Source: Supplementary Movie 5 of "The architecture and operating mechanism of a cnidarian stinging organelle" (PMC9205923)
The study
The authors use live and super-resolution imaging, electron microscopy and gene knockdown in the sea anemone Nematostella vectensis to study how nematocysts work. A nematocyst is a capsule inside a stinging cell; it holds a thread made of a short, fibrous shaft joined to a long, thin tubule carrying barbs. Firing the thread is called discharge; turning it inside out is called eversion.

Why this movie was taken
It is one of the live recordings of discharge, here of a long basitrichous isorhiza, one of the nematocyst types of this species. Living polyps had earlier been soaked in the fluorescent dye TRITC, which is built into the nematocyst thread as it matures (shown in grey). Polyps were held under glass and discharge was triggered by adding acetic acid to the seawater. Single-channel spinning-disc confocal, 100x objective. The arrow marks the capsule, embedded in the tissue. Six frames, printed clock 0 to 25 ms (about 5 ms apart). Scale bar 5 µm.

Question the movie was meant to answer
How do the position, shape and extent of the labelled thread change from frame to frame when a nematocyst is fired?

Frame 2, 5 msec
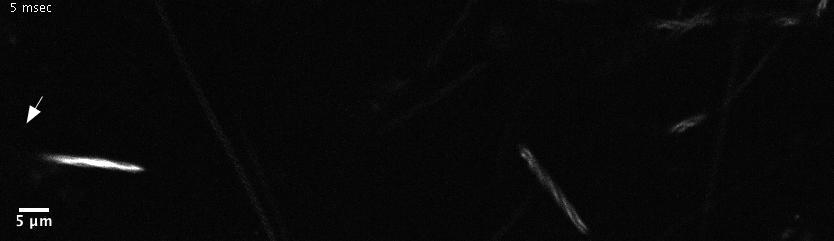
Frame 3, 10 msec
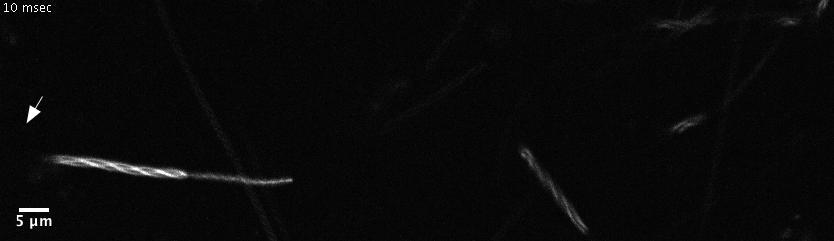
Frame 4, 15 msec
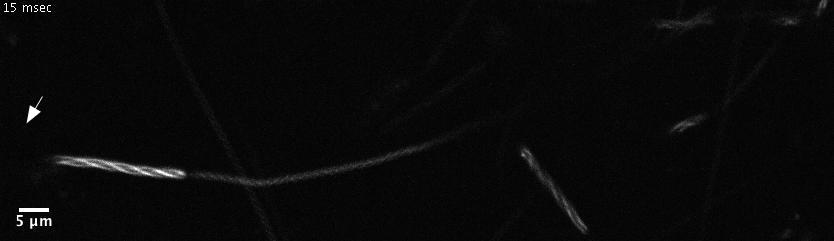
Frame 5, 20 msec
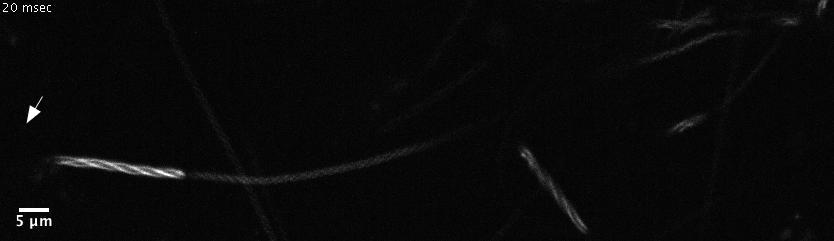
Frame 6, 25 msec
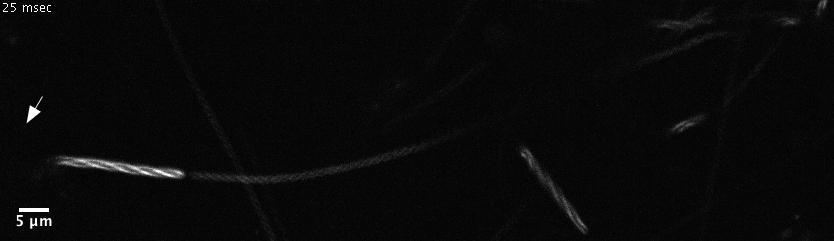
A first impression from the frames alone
Dimming in order may show the trailing end of uneverted tubule sweeping forward on the schedule tip eversion predicts. Seen: the stretch laid down by 10 ms lost about half its TRITC signal by 15 ms, the shaft lost only about a tenth, and the middle stretch looks brighter at 15 ms than at 20 ms, while neighbouring spent threads stay constant. Established: in a tube everting at its tip, a tubule of total length T everted to L leaves its inner layer clear up to 2L-T. Inference: with L about 57 µm at 15 ms and T about 95 µm, the inner layer should have just cleared the first 19 µm or so and still fill the middle. That matches which stretch had dimmed, and by how much if two equally labelled layers become one. If right, unresolved brightness can be used to track the inner layer.

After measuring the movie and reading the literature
Fired sting thread dims as inner tubule leaves
In two of two long sting threads seen firing without being held up, the first stretch lost about half its glow within 5 ms, mostly from a narrow central line, as expected if the still-inverted inner tubule had just passed through; the sharp front predicted for this movie is not resolved.

The predicted sharp front is not there. The first reader reasoned that a tubule everting at its tip carries still-inverted tubule inside it, and that at 15 ms the trailing end had just cleared 19 µm. At 15 ms the middle stretch is only 24-34% brighter than later, and the excess rises gradually; a line fits at least as well as a step at 17 or 19 µm. Tip position is a lower bound, and beyond about 40 µm depth or focus intrudes. The schedule is therefore untested at 5 ms resolution.

The dimming is real. Between 10 and 15 ms the first 18 µm of tubule lost 44-48% of its signal, while a spent shaft stayed at 377-387. The shaft's small percentage loss is of the same order in absolute terms, and it is axial: 8 of 8 shaft blocks carry a narrow central excess at 10 ms that averages near zero at 15 ms, with the flanks changing by about 3-5%. Something labelled lay on the axis and left. The paper's Fig 2f shows such a filament, the barb column of the uneverted tubule, and Supplementary Fig 6a shows a discharged tubule without it. That the lost light is that column is inference.

It is not the only process. At 10 ms the tubule's flanks are raised as well, and its profile is narrower than later, so the wall was relaxing too. In Movie 7, a partly everted thread, new stretches dim by about 20-25% within 5 ms and then hold. Wall relaxation could account for that share.

Movie 10 gives the clearest repeat (n = 1). In its second discharge the proximal ~5 µm fell from 830 to 429 in one frame while a stretch about 9-14 µm out was still at 993; both ended near 470-510. The brightness falls again further out, so it is a bright band rather than a filled tube. In Movie 11, an arrested thread, a bright piece moves forward and leaves tubule about 15-25% dimmer. Movie 6 could not be measured. Thus the twofold loss is seen in 2 of 2 measurable unarrested discharges, too few to generalise.

Novelty is limited: the authors already mark the inner tubule by brightness in Movie 11 and describe its travel in text and Fig 4. They neither report nor plot the dimming in Movie 5. The geometry is published for microsporidian tubes. The result is modest quantitative support for a known mechanism.

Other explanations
1. Untwisting or relaxation of the everted wall (paper's Stage 1 to 2). For: FWHM 0.58-0.75 to 0.92 to 1.0-1.25 µm; raised flanks at 10 ms; Movie 10 widens, 5.1 to 6.1 px; Movie 7 new stretches fall from about 390-404 to about 300 in 5 ms, then hold. Against: does not explain the axial loss in the already everted shaft. Contributes about 65%; sole cause about 12%.
2. Defocus. For: flanks fall beyond about 40 µm. Against: elsewhere the centre falls far more than the flanks. Sole cause 3%; main cause beyond 40 µm about 60%.
3. Bleaching. Against: spent shaft constant; Movie 7 holds from about 30 to 70 ms; held-up first thread in Movie 10 about 1100 to 950-1070 over 60-160 ms, then rising to 1240-1270 as it moves. Under 1%.
4. Display scaling or saturation. Static threads constant; few clipped pixels. Under 2%. But brightness, contrast and gamma were hand-adjusted and background subtracted, so 'half' is not a dye count.
5. The schedule as stated (sharp twofold step at 19 µm by 2L-T). Not shown in Movie 5; the sweep direction is supported in Movie 10. About 20% that it holds quantitatively.

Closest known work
PMC9205923 (source, opened) is nearest: same inner tubule, and Movie 11 follows it by brightness in an arrested short basitrich. Left as new: a measured, mostly axial loss in freely everting threads (n = 1 in Movie 5, n = 1 in Movie 10).
PMC10942582 (opened, passages): microsporidian polar tube energetics; defines overlapping everted/uneverted length, the open length without uneverted tube, and a change at 50% fired: the same geometry, modelled, in a different organelle.
PMC7805729 (opened, passages): everting vine robots; tail material travels inside and becomes wall at the tip; engineering.
PMC7526891 (not opened, search result only): microsporidian polar tube dynamics.
Searches returned no other live intensity tracking of an inner nematocyst tubule; they cover only openly licensed titles and abstracts.

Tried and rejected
Step against line at 15 ms: no preferred step at 19 µm. Core width varied over three values: conclusion for the shaft unchanged. Drift, bleaching and saturation rejected. 'Late profile + core' is not a clean description of the tubule at 10 ms (scale 0.28 at 12-17 µm, 0.67 in the connector), so the claim rests on the shaft and the Movie 10 front. First Movie 7 trace used a misplaced path (negative values), discarded and replaced by a background-subtracted mask. Movie 6: three events viewed, small dense drifting threads, no usable tubule profile. 8-12 µm in Movie 5 left out of fits because another thread crosses there.

